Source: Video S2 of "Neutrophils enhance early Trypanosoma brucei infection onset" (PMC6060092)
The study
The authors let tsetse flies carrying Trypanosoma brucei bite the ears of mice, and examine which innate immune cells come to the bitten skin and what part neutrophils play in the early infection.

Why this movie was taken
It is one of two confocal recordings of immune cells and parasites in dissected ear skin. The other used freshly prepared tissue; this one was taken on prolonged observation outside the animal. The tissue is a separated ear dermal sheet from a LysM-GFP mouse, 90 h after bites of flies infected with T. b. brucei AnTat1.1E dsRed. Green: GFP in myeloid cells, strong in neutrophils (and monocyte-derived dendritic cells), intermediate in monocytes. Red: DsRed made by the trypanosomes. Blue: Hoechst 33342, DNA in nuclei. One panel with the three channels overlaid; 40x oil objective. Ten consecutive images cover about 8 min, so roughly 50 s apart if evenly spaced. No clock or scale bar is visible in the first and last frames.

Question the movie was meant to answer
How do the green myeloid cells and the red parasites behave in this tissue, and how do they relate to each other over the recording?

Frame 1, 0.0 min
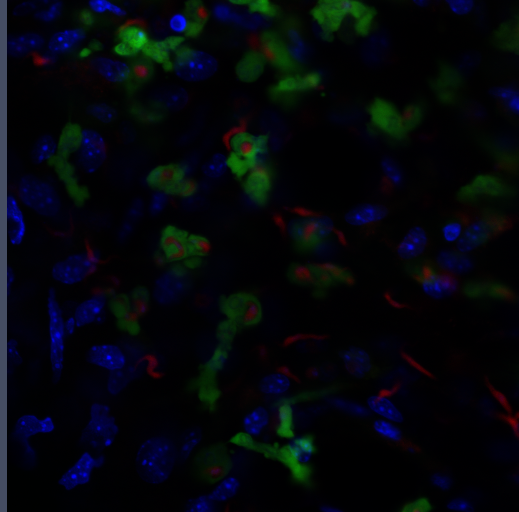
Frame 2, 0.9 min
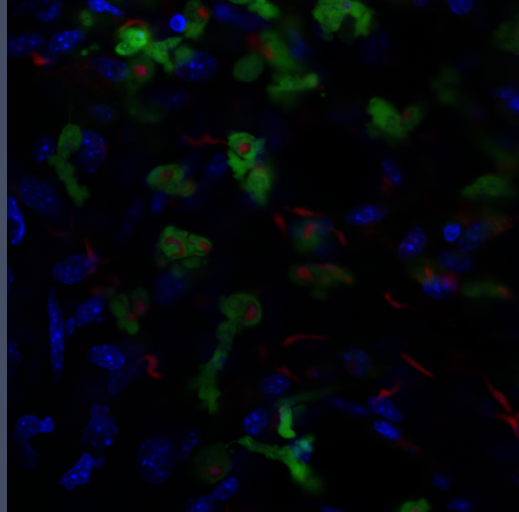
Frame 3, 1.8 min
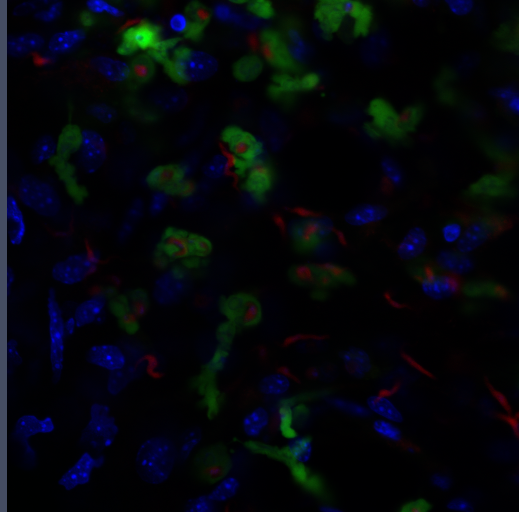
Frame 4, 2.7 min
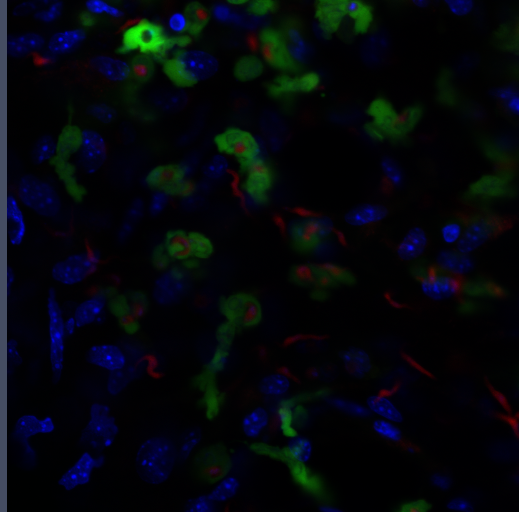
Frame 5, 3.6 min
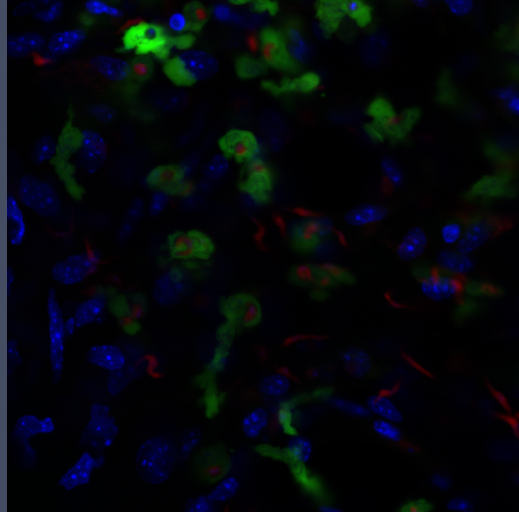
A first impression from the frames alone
Cargo seems to sit mainly in dimmer, slower GFP cells, while the brighter elongated crawlers look empty. Frames: the elongated cell near the top and the crawler near the lower edge are relatively bright, move or shorten clearly and show no DsRed. Many cargo-bearing cells are dimmer, broader and keep their place. Knowledge: LysM-GFP is strong in neutrophils and monocyte-derived dendritic cells, and intermediate in monocytes. Inference: much of the parasite clearance may be by monocyte-lineage cells rather than neutrophils, or ingestion may slow cells. Focal depth also alters apparent GFP brightness, and this is an impression, not a count.

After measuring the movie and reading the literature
Bright and dim immune cells both hold parasites
In one field of infected mouse skin, 5 of the 10 brightest and 10 of the 13 dimmer immune cells held parasite material, so there is at most a weak leaning towards dim cells, and the recording cannot tell neutrophils from monocytes.

What cannot be tested comes first. This movie has no label that separates neutrophils from monocytes, it shows one optical plane, and it does not film an uptake. The ideas that monocyte-lineage cells do the clearing, or that ingestion slows cells, are therefore open.

What can be seen is whether parasite material goes with GFP brightness and movement. I followed 23 GFP cells or cell parts, 15 with compact DsRed inside and 8 without. Cargo was in 5 of the 10 brightest and 10 of the 13 dimmer cells. Median brightness was 55 with cargo and 82 without (p=0.056), median step 1.6 and 2.1 px per frame (p=0.076). So the first reader's impression has the right direction, but not as a clean split: D, H, J, K and E are bright and loaded, G and I dim and empty.

The trend depends on scoring. The crawler near the top carries red at its front in the early frames, and one of those at the lower edge overlies a blurred red body throughout. If both hold cargo, the differences vanish (p=0.43 and 0.56). Other choices go the opposite way: calling the weakly violet cell D empty gives p=0.015 for brightness, treating R and R2 as one cell gives p=0.039 for brightness and 0.026 for movement, and the six dimmest cells all hold cargo. Crude focus adjustment leaves a 1.5-fold difference at p=0.055. These tests are uncorrected and come from one field, so a partial bias is neither shown nor excluded.

Video S1 does not help: parasites there swim freely (red overlap 0.11 against 0.69) and few cells hold anything.

The paper states that both GFP-high and GFP-intermediate cells engulf trypanosomes upon prolonged observation, and Fig. 3B, the same field, shows red inside bright and dim cells. The figures I viewed, including S3, S4 and S5, do not count cargo by GFP level. Fig. 1 shows roughly three times as many monocytes as neutrophils in the ear at 90 h, so monocytes could hold most parasites without any preference. Monocyte-derived dendritic cells are GFP-high as well, so brightness alone would not name the cell.

The nearest other paper opened, PMC7660907, resolves which skin phagocytes hold Leishmania with lineage markers. Nothing comparable was found for tsetse-borne trypanosomes. My verdict: uptake across the brightness range, already stated by the authors; the leaning towards dim, slower cells is unproven.

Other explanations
1. GFP-intermediate monocyte-lineage cells are favoured over neutrophils per cell: about 0.15. For: dimmest six all with cargo. Against: bright cargo cells; monocyte-derived dendritic cells are GFP-high too; GFP values here form no clear two groups. Blood GFP-high and GFP-intermediate cells differ severalfold (Fig. S5), and simulated power is 0.91 for a 2-fold group shift, so a complete lineage split is unlikely, partial enrichment possible.
1b. Monocytes hold most cargo simply by number: plausible and compatible with the best explanation. Fig. 1 at 90 h after infected bites reads roughly 7,500 monocytes to 2,350 neutrophils per ear, so equal uptake per cell would already put more cargo in monocytes. Not measured in this field.
2. Ingestion slows cells: about 0.1. For: T, F, S have the largest steps and are scored empty. Against: N and J move with cargo, I and R2 are still without; S and F may have cargo; no uptake filmed, so order is unknown.
3. Ageing phagocytes lose GFP and mobility after long observation: about 0.05, untested.
4. Detection bias (red easier to see against dim green; moving thin cells leave the plane): about 0.05 as main cause; a likely contributor, size unknown.

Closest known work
PMC6060092 (source, opened): the same movie; states uptake by both GFP levels. Differs: no count by GFP level, no speeds. What is left as new is only the count made here and an unproven leaning.
PMC7660907 (opened, passages; nearest other paper): Leishmania major by sand fly bite; flow cytometry finds resident macrophages predominant early, with neutrophils, monocytes and monocyte-derived dendritic cells also infected; imaging in LysM-GFP ears. Same question and reporter; other parasite, lineage resolved.
PMC8435793 (opened, passages): LysM-EGFP ear pinna, S. aureus; recruited phagocytes slower toward biofilm. Compares inocula, not cargo per cell.
PMC8110744 (opened, passages): intradermal T. brucei; cites the source for rare neutrophil engulfment; no cargo by cell type in the passages read.
PMC4819607 and PMC5507415 (search abstracts only, not opened): undigested lysosomal material impairs macrophage migration; macrophages as main phagocytes in leptospirosis.

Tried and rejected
Drift, repeated frames, saturation: not the cause. Automated red percentile as a cargo call: rejected, adjacent free parasites contaminate it (cell A). Focus as full explanation: not supported; brightness against edge sharpness rho 0.19, p=0.38, adjusted fold 1.49, p=0.055; the proxy is crude. Brightness against step over all 23: rho 0.52, p=0.011; within cargo cells rho 0.27, p=0.33, within empty cells rho 0.50, p=0.21, so a link independent of cargo is not shown. Alternative scoring of S, F, D, R/R2, M, U, V: a check. Video S1: red frame-to-frame overlap 0.11 against 0.69 in S2; at least two GFP cells hold a small violet body, too few to test. My first draft called the trend 'not real'; the variants in a check do not justify that, and I have narrowed it to unproven.

